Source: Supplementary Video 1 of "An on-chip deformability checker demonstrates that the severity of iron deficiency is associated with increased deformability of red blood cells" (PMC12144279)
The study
The authors take venous blood from people with or without iron deficiency and anemia, wash the red blood cells, push them by pressure through a microfluidic chip that models narrow vessels, and measure cell size, shape and speed.

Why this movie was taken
It illustrates the assay. Human red blood cells in buffered saline with 1% albumin are filmed unstained, in grey, by a high-speed camera on a microscope. The 2 µm beads (black dots) were added to estimate flow rate. The long bars are fixed obstacles, 50 µm long and 5 µm wide, in a passage 200 µm wide and 3.5 µm deep; the gaps between them are the constrictions, 3.10, 3.65, 4.20, 4.20, 3.65 and 3.10 µm wide from top to bottom. Experiments were done at 26 °C. Frame interval and blood donor are not given. The journal corrected swapped labels of Videos 1 and 2, so this file could be the other one, from the iron-deficiency anemia group.

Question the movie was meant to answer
How do red blood cells move and change shape, if at all, before, inside and after the constrictions, compared with the beads?

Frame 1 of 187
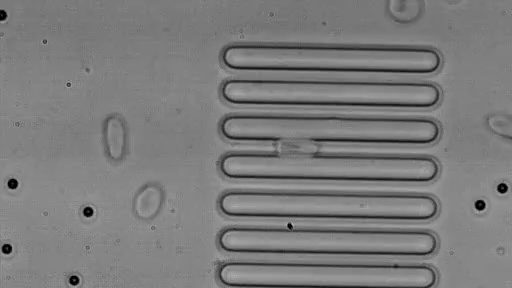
Human red blood cells are being made to pass through slits narrower than their resting diameter, much as they must in capillaries. A mature red cell has no nucleus and cannot crawl, so the fluid has to carry it. In healthy cells, a discoid shape with surplus membrane area, fluid haemoglobin-rich contents and an elastic spectrin network under the bilayer allow bending and shear at nearly constant area and volume. Iron deficiency can alter cell size, haemoglobin content and membrane mechanics; the assay asks whether shape and speed in the slits reveal this, with rigid beads reporting the flow.

At this moment one cell already occupies a central 4.20 µm gap. It fills the gap from wall to wall and is drawn out to roughly 9 µm along it, with blunt ends, so its membrane is conforming to the channel. Two cells in the open passage are also oval, the narrower about twice as long as wide and lying across the axis of the gaps. Since the 3.5 µm depth already confines them, these outlines may reflect flow, tilt or intrinsic shape. Another cell on the opposite side is tapered. The beads remain round. A single frame cannot yet show flow direction, speed or recovery, nor identify the donor group.

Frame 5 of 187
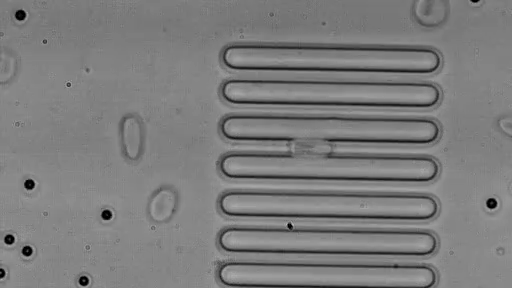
Pressure-driven flow is carrying the red cells from the side with the two oval cells, through or around the bars, toward the side with the tapered cell. The cell in the 4.20 µm gap slides about 3 µm further and stays close to 9 µm long, still filling the gap. It has probably reached a steady confined shape, because after the initial squeeze at the entrance, uniform walls demand no further deformation.

Upstream, the two oval cells advance about 3–4 µm with their outlines and tilt nearly unchanged, while most nearby beads cover about 4–5 µm. The confined cell therefore isn't lodged, and wall drag has not slowed it much relative to its surroundings, although no bead in the same gap gives a direct comparison. A rounder cell bypasses the array and moves almost 6 µm, probably because the wider side path offers less resistance; its greater speed therefore says little about deformability. No cell has yet been seen entering or leaving a slit, so recovery remains untested.

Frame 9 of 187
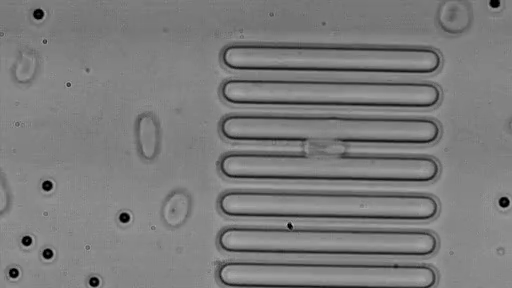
The confined red cell keeps gliding at nearly constant speed and shape: it advances about 3.3 µm, much as before, and stays about 9 µm long. Steady sliding fits a membrane and cytoplasm that have already adapted to the gap, with flow now working mainly against drag in the thin fluid layer at the walls.

In the open passage the narrow oval cell moves about 3.7 µm and the tilted one 3.2 µm, with no clear stretching, so the approaching flow is still too gentle to reshape them. The tilted cell and a neighbouring bead also drift slightly sideways, probably following streamlines that bend around the bars. Most nearby beads cover 4–5 µm but one covers only 2.4 µm, so depth or local flow affects speed too, and cell lag alone cannot indicate stiffness. The dark particle in a 3.65 µm gap is stationary, so it cannot serve as a flow tracer.

A newly arrived upstream cell has a notched outline, perhaps a folded or cup-shaped cell. The tapered cell has almost left view.

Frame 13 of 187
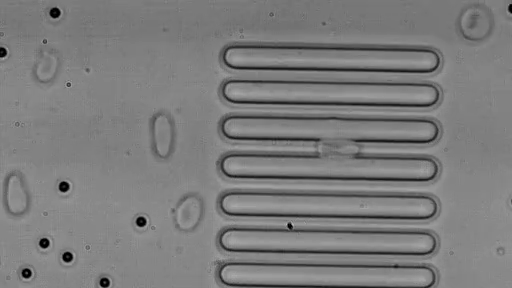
The red cells are still carried passively, and those ahead of the bars may be slowing as resistance diverts part of the flow around the array. The narrow oval cell and the tilted cell advance only about 3.4 and 2.9 µm, slightly less than before, whereas the notched cell and a newly visible pear-shaped cell farther upstream cover about 4.6–4.7 µm. Nearby beads range from 2.5 to 4.6 µm, so the cells do not consistently lag behind rigid tracers; position and depth matter too.

The tilted cell and the bead beside it drift sideways together toward a 3.65 µm gap, supporting streamline steering. The pear-shaped cell is asymmetric before meeting any slit, so an irregular outline alone cannot be blamed on constriction.

The confined cell moves about 3 µm and stays roughly 9 µm long, in a sustained squeeze. The bypassing cell remains rounded as it curves inward beyond the array, probably with reconverging flow; never confined, it says nothing about recovery.

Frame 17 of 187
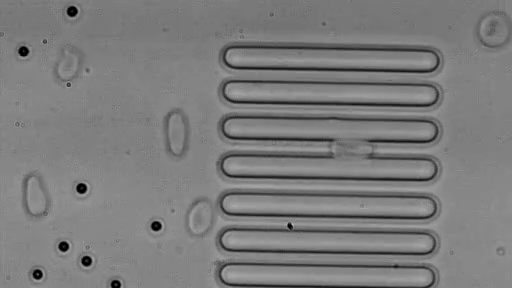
The tilted red cell is about to make the first slit entry that could be watched here. Flow has carried it to within roughly 1 µm of the bar ends, but it still keeps its oval outline and tilt. It advances only about 2.6 µm while drifting about 1 µm sideways toward a 3.65 µm gap, probably because flow diverges around the blunt bar tip. A rigid bead behind it makes much the same sideways shift, so the steering needs no cell deformation. The stationary particle in that gap could partly obstruct its passage.

The narrow oval cell slows slightly to about 3.2 µm, whereas the pear-shaped and notched cells upstream still cover 4.4–5 µm. Their irregular outlines persist, which argues against a brief flow-induced distortion.

The confined cell glides another 3 µm, still about 9 µm long. Beyond the array, the bypassing cell stays rounded but slows from nearly 6 to about 4.5 µm, probably as flow spreads back across the full passage.

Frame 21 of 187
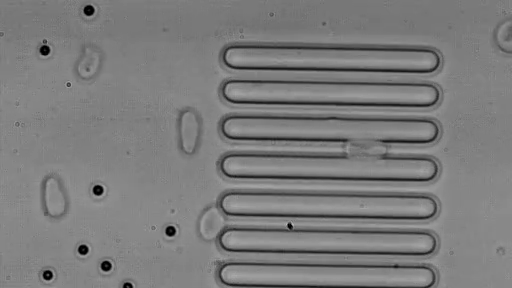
The tilted red cell has reached the mouth of its 3.65 µm gap and is starting to be squeezed. Its leading side now projects between the two bar tips, while its upper shoulder meets the bar above. Flow probably presses this cell against the tips while drawing its front into the slit; surplus membrane would let it fold and extend without much stretching. Most of the cell is still outside and about 8 µm across, so the main deformation lies ahead.

First contact has not yet held it up: it still advances about 2.6 µm, shifting another 1 µm sideways to line up with the gap. The bead behind matches that shift, again pointing to streamlines.

The narrow oval cell keeps its shape but slows to about 2.9 µm, in line with resistance from the array. The confined cell slides about 3.2 µm, its shape essentially unchanged. The bypassing cell is leaving view.

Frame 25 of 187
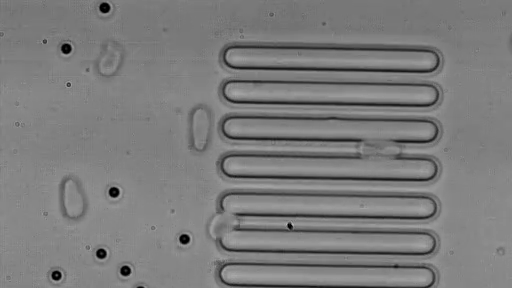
The tilted red cell is now folding into its 3.65 µm gap, the first entry caught in this movie. Its leading part has become a tongue that fills the gap and reaches about 3–4 µm past the bar tips, while the rear still bulges outside, roughly 6–7 µm across instead of 8. The front gains about 3.3 µm and the rear only 2.6 µm, so the cell is lengthening along the gap as membrane and haemoglobin are drawn inward. That needs bending and spectrin shear, and the pressure drop across the partly plugged mouth probably drives it. The cell never stalls, though its rear may be slowing.

The bead behind no longer shares the cell's path: it shifts nearly 2 µm sideways, past the occupied gap. The entering cell may be diverting flow, although streamlines splitting around the bar tip could do the same.

The narrow oval cell slows further to about 2.5 µm, unchanged in outline. The fully confined cell keeps its 3.2 µm pace and 9–10 µm length.

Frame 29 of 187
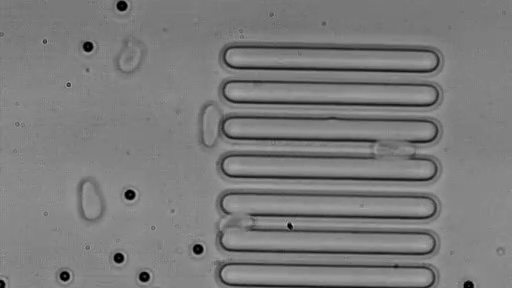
The tilted red cell has drawn almost all of itself into the 3.65 µm gap, without a visible pause. Its front advances about 3.5–4 µm and its rear only about 2.3 µm, so the cell has lengthened to nearly 8 µm while the bulge outside shrinks to a small cap at the bar tips. At nearly constant volume, narrowing has to be paid for by lengthening, so haemoglobin-rich contents are probably flowing forward as the spectrin network shears. The stationary particle still lies about 8 µm ahead.

The trailing bead moves another 2.3 µm sideways, toward the neighbouring 3.10 µm gap, which fits flow dividing at the bar tip, perhaps aided by the plugging cell.

The narrow oval cell slows slightly to about 2.3 µm and arrives broadside at a blunt bar tip, with its ends overhanging a 3.65 and a 4.20 µm gap. It drifts about 1 µm toward the narrower gap and is not yet bent. The confined cell glides about 3.4 µm, still elongated, with its front roughly 5 µm from the exit, where recovery can be tested.

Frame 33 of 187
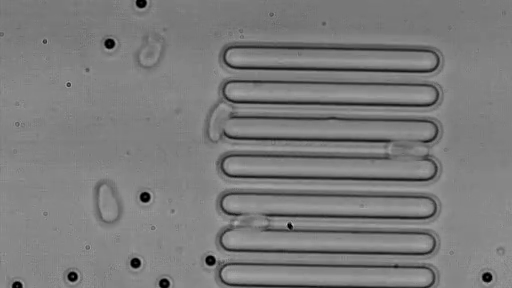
The narrow oval red cell is now bending around a bar tip, so its outline is no longer fixed as it was during the approach. Its upper end hooks about 3 µm forward into the 3.65 µm gap, while its middle is held against the tip and its lower end lags and slides about 1 µm toward that gap. Flow into the slit is probably pulling one end while the bar blocks the middle. Thin, area-rich membrane bends cheaply, so little stretching is needed. This cell enters by folding over a bar, unlike the tilted cell, which arrived nearly centred on its gap.

That earlier cell is now wholly inside its slit, just over 8 µm long. Its rear has sped up from about 2.3 to 3.2 µm, close to the front's 3.7 µm, so the entry squeeze is ending.

The cell in the 4.20 µm gap keeps its length; its front is about 2–3 µm from the exit. The pear-shaped cell still matches a neighbouring bead, at about 3.5–4 µm.

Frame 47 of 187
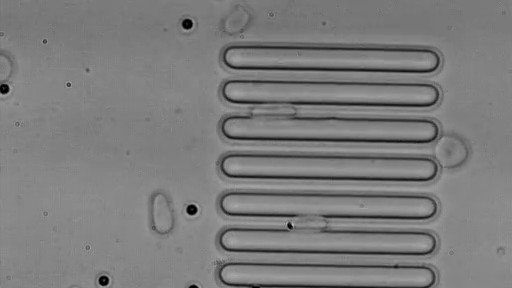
The first visible exit shows this red cell springing back from its squeeze. As its front leaves the 4.20 µm gap, it fans out while the rear is still held inside; once free, the cell is a nearly round outline about 7.5–8 µm across, down from about 9 µm long. Elastic recoil of the spectrin network and membrane bending probably restore the disc as wall pressure ends, with expanding flow perhaps helping to spread the front. Its shape before entry was not seen.

The narrow oval cell unhooks its tail from the bar tip and slides wholly into the upper 3.65 µm gap without stalling. It is about 10 µm long there, hardly more than in the open passage, so it has mainly bent and turned end-on, narrowing by about 1 µm. It is only about 1 µm longer than the tilted cell in the matching gap, a difference probably set by cell size or shape, since gap width is the same. The tilted cell passes the stationary particle without slowing, making the suspected obstruction unlikely.

The notched cell and its neighbouring bead divert around the array. So does the bead I expected at the 3.10 µm gap: it passed outside the outermost bar instead, although it was narrow enough to fit.

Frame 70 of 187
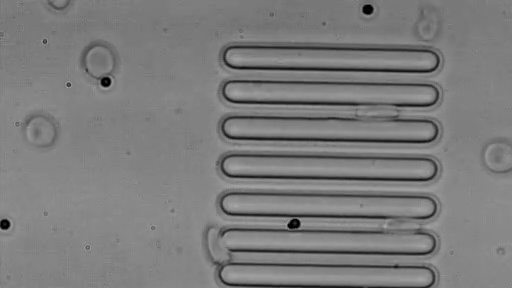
Confined red cells now have a direct rigid comparison: a bead follows the tilted cell into its 3.65 µm gap and covers about 15 µm while the cell covers about 10. In the open passage, by contrast, a round cell and the bead beside it keep pace. The lag inside need not mean stiffness: a gap-filling cell must travel near the mean flow speed, whereas a small bead can ride the faster centre.

Both cells in 3.65 µm gaps keep their lengths to within about 0.5 µm and glide 21–24 µm without stalling, so the sustained squeeze is steady.

The pear-shaped cell slows as it meets a bar tip between 3.65 and 3.10 µm gaps. It is now draped over the tip, its end hooking into the narrower one, again by cheap membrane bending.

The recovered cell stays round while slowing to about 0.5 µm per frame, so recovery persists beyond the exit. The never-confined notched cell remains irregular, suggesting intrinsic shape or orientation.

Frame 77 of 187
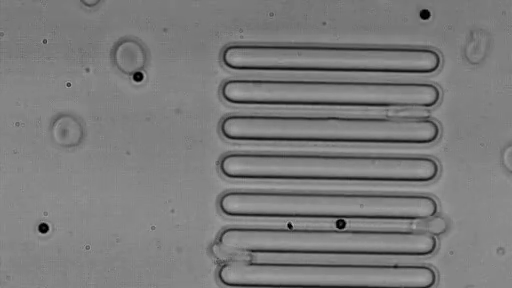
The pear-shaped red cell is folding into a 3.10 µm gap, the narrowest in the array and the tightest entry seen so far. Its leading tongue advances about 5 µm, reaching roughly 7 µm beyond the bar tips, while its rear, hooked over the upper tip, gains only about 1 µm. Flow is probably unwinding this draped part and drawing membrane and haemoglobin forward; the front never stalls.

At the other end, the tilted cell begins leaving its 3.65 µm gap. Its front swells beyond the bar tips to slightly more than the gap width while its rear stays squeezed, so release starts locally as soon as the walls end, probably by elastic recoil aided by spreading flow. It advances about 6 µm against 11 µm for the bead behind, reinforcing the rigid bead's lead in that gap.

The longer cell in the matching gap moves about 7 µm, no slower despite its length. The recovered cell stays rounded as it leaves view.

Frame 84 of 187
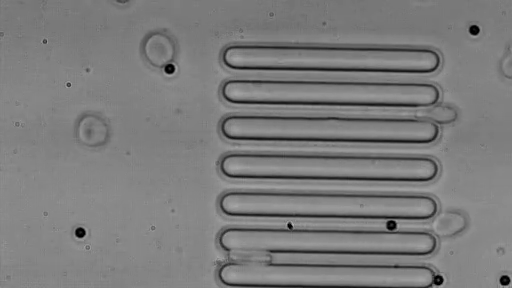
The tilted red cell has come free of its 3.65 µm gap and is already close to the shape it entered with. Its front spread first while the gap still held its rear, and now the rear is just clearing the bar tips. The cell has widened from under 4 µm to about 6 µm and is about 8 µm long, against roughly 6 by 8.5 µm before entry; its rear alone still tapers. Elastic recoil, helped perhaps by widening flow, has therefore reshaped it almost as fast as the walls let go. It advances about 5 µm against nearly 12 µm for the bead behind.

The longer cell is leaving the matching gap. Its freed front has swelled only to about 4 µm, less than the tilted cell's. That need not mean stiffness: it was already narrow before confinement, so it may be unfolding back to that shape, or may be lying edge-on.

The pear-shaped cell has pulled its hooked rear off the bar tip and now lies wholly in the 3.10 µm gap, about 10 µm long. Its rear gained about 4 µm, nearly matching the front's 4.5 µm, so its entry squeeze is essentially complete, without a stall.

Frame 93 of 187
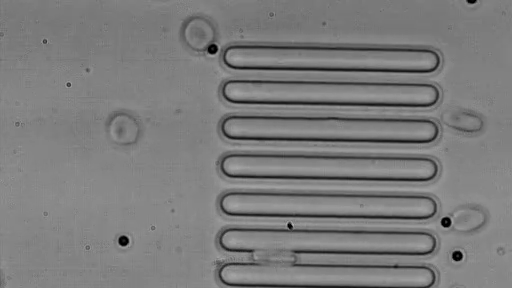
The two red cells released from the 3.65 µm gaps regain nearly the outlines they entered with, so the squeeze has left little lasting change. The longer cell is now fully free, about 9.5 µm long and 4.5 µm wide, against about 10 by 5 µm before entry. The tilted cell moves another 4.5 µm and stays about 6 by 8 µm, against 6 by 8.5. A circle is therefore not the shape these two cells return to; their oval outlines came before the slits, whether intrinsic or set by depth confinement and orientation.

The bead behind the tilted cell brakes from about 1.8 to 0.7 µm per frame as the flow widens, almost catching the cell and then nearly matching its speed. Its large lead was therefore mainly inside the gap.

In the 3.10 µm gap, the pear-shaped cell glides about 5.7 µm at nearly constant length, confirming steady confinement. A rounder cell heading around the array nearly keeps pace with its neighbouring bead, which gains less than 1 µm.

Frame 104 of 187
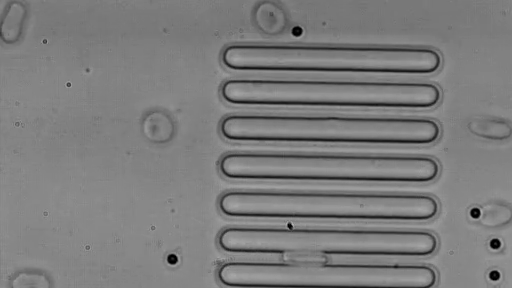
In open flow beyond the slits, the two released red cells keep their elongated shapes, still close to those they had before entry, so elastic recovery is essentially over. The longer cell turns closer to the flow axis but remains about 10 by 4.5 µm, and the tilted cell remains oval, tapering behind. The bead at its tail now moves with it, both covering nearly 7 µm, supporting the idea that the bead's lead belonged to the gap.

Beside the array, however, a bead gains about 3 µm on the rounder bypassing cell, so their near-match did not last. Depth confinement probably drags more on this wide cell than on the small bead, but neighbouring streamlines may also differ in speed. A bead can therefore outrun a cell without any slit.

In the 3.10 µm gap, the pear-shaped cell glides another 7 µm, at steady speed and about 10 µm long. A rounded cell about 11 µm upstream of the bars is approaching a tip between 3.65 and 4.20 µm gaps, offering another entry test.

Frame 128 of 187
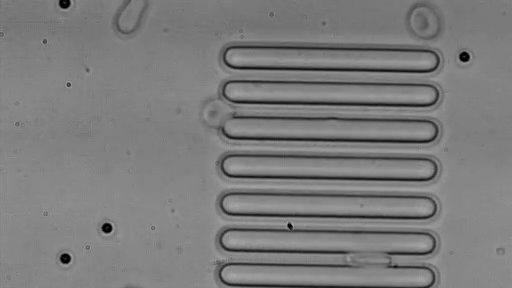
The rounded red cell is starting to fold into a 3.65 µm gap, after drifting about 3 µm sideways with flow that probably divides around the bar tip. It keeps its outline until it reaches the tips, then pushes out a tongue about 2 µm into the gap while most of the cell stays outside. Its centre slows from about 2.5 to 1.5 µm per four frames, probably from rising resistance near the tip and the first contact, but it never stops.

In the 3.10 µm gap, the pear-shaped cell glides nearly 15 µm at its earlier pace and stays about 10–10.5 µm long, so even the tightest gap allows steady sliding.

Beside the array, the bead's lead over the bypassing cell grows until the bead passes the last bar and turns inward; then it slows and the lead shrinks. Local flow therefore sets much of this difference. That cell keeps its near-round outline, while another arriving upstream is already elongated.

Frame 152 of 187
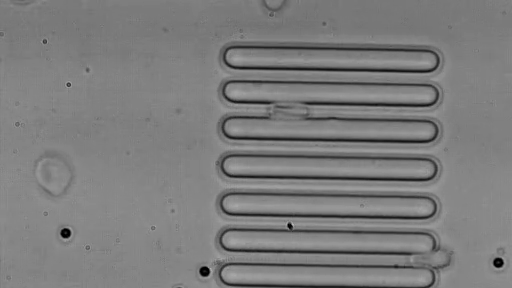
The rounded red cell folds fully into its 3.65 µm gap within about eight frames, with no stall. Its front at first outruns its rear, about 3.5 µm against 2 µm per four frames, stretching the cell from about 7.5 to 9.5–10 µm; it then glides steadily at 2.5–3 µm. Lengthwise streaks inside it suggest a folded membrane, a low-strain way to fit surplus area.

The pear-shaped cell brings the first exit seen from a 3.10 µm gap. Its front swells to about 4.5 µm beyond the bar tips while its rear remains confined, so even the tightest squeeze starts to reverse locally, probably through membrane recoil and spreading flow. Full recovery is still untested.

Upstream, a broad cell about 8.5 by 10 µm, pointed on one side before any slit, advances about 3.6 µm per four frames against 4.7 µm for a nearby bead. Depth confinement probably contributes, though their streamlines differ. The bypassing cell slows from nearly 6 to 3 µm per four frames yet stays near-round as it leaves view.

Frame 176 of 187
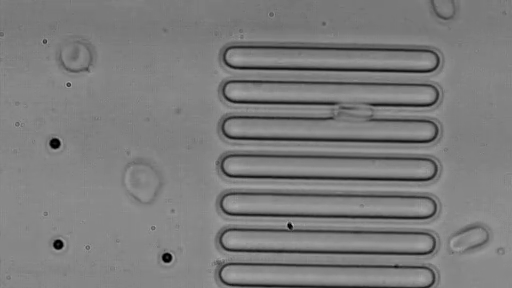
The pear-shaped red cell escapes the narrowest, 3.10 µm gap and returns almost to its earlier outline. Its front swings toward the array's midline while the rear is still clearing the bar tips, probably turned by bypass flow closing in behind the bars. Once free, it is a capsule about 9.5 µm long and 4.5 µm wide, against 9.5 by 5 µm before entry, so membrane recoil has restored its length and most of its width. Only its taper has faded; slow relaxation, a persisting fold or a changed viewing angle could explain this, so stiffness is not established. It slows to about 1.1 µm per four frames while clearing the tips, then moves at about 1.5 once free, against 2.4 inside, as flow widens.

The folded cell in the 3.65 µm gap glides nearly 15 µm at steady speed and length, keeping its lengthwise streaks, which supports a stable fold.

Upstream, the broad pointed cell slows from about 3.7 to 3.1 µm per four frames, and the nearby bead from 4.3 to 3.4. The array's resistance therefore probably brakes both. The cell neither tumbles nor loses its point, so approach flow barely deforms it.

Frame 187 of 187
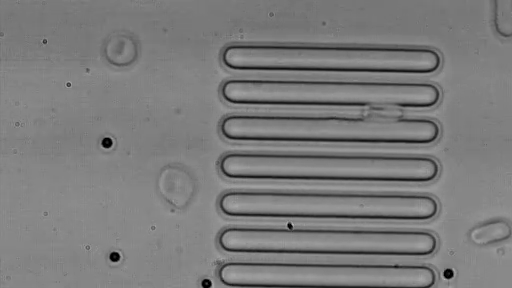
The freed pear-shaped red cell stays a capsule about 9.5 by 4.5 µm, so no further widening follows its squeeze. It swings closer to the flow axis and speeds up from about 1.5 to 1.8 µm per four frames, probably as bypass flow rejoins it. An elongated cell that went around the array drifts inward too, its narrow outline owing nothing to a slit.

The folded cell still glides in its 3.65 µm gap at about 2.5 µm per four frames, but the movie ends before it exits, leaving its recovery untested.

Upstream, the broad pointed cell lines up with a central 4.20 µm gap, its shape unchanged about 5–6 µm from the bars. A rounder cell and a bead drift outward, showing flow dividing around the array.

Overall, these cells deform at entry and slide steadily inside. The three seen both before and after a slit return close to the outline they entered with. One bead outran a cell in a gap, and another outran one outside; none of this identifies the donor group.

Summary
Red cells lack motors and are carried by pressure-driven flow, which also steers them around or between the bars. At a slit they bend and fold inward, lengthen slightly or turn end-on, then slide at nearly constant shape. Surplus membrane, fluid haemoglobin and the elastic spectrin network probably allow this.

One cell was already in a 4.20 µm gap at frame 1, about 9 µm long; by frame 47 it was out and nearly round. The tilted cell reached a 3.65 µm gap at frame 21, was inside by frame 33 and free by about frame 84, remaining oval at frame 104. The narrow cell bent over a bar tip at frame 33, was inside the other 3.65 µm gap by frame 47, and was free and still elongated by frame 93. The pear-shaped cell folded into a 3.10 µm gap around frames 70–84 and was a free capsule by frame 176. A rounded cell entered at frame 128 and was still confined at frame 187. No observed entry stalled. Frame interval is unknown, so these are not clock times.

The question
Largely answered for these few cells. Before the slits, cells keep their outlines while slowing near the bars (frames 1–21). At entry they fold and stretch (21–33, 70–84, 128–152); inside, they glide at steady length. After exit, the three cells seen on both sides return close to their own entry outlines: tilted, about 8.5 by 6 µm before and 8 by 6 after; narrow, 10 by 5 and 9.5–10 by 4.5; pear-shaped, 9.5 by 5 and 9.5 by 4.5, with less taper. The one that became round (47) was not seen before entry.

Beads stay round. One moved at 1.4–1.8 µm per frame in a 3.65 µm gap against 0.94 for the cell ahead (60–88), then nearly matched it outside (93–104). In the paper's other movie, beads likewise cross 3.65 and 4.20 µm gaps about twice as fast as cells. That fits small particles riding the fast centre of the flow, so lag alone does not measure stiffness. Outside gaps beads matched or outran cells. Few cells, unknown frame interval and uncertain donor group prevent conclusions about iron deficiency.

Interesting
First, two cells in the same upper 3.65 µm gap travelled at different speeds: the narrow cell at about 1.0 µm per frame, the later folded cell at about 0.6. Changing flow is unlikely, because beads at comparable upstream positions differed by only about 6% over time and each cell held its speed. Cell volume, folding or wall drag are left; the difference is certain, its cause is not. Simultaneous pressure recording, beads in that gap and single-cell volume measurements would help.

Second, the pear-shaped cell left the 3.10 µm gap with its length and nearly its width, but its taper faded. Slow viscoelastic recovery, a retained fold or a turned view are possible; I have low confidence in any one. Healthy cells elsewhere relax in about 100–300 ms [PMC7303906], which cannot be compared here without a frame interval. Longer tracking with three-dimensional imaging could separate them.

Third, narrow, pear-shaped and pointed cells existed before any slit and kept those outlines after one. In the other movie, free cells are mostly near-round. Pencil-shaped and teardrop cells occur in some smears from mostly microcytic anaemia [PMC11663394], but orientation matters and the movie labels were once swapped, so I cannot name the donor group. Imaging the same cells at rest in deeper channels, alongside smears from identified donors, would test this.

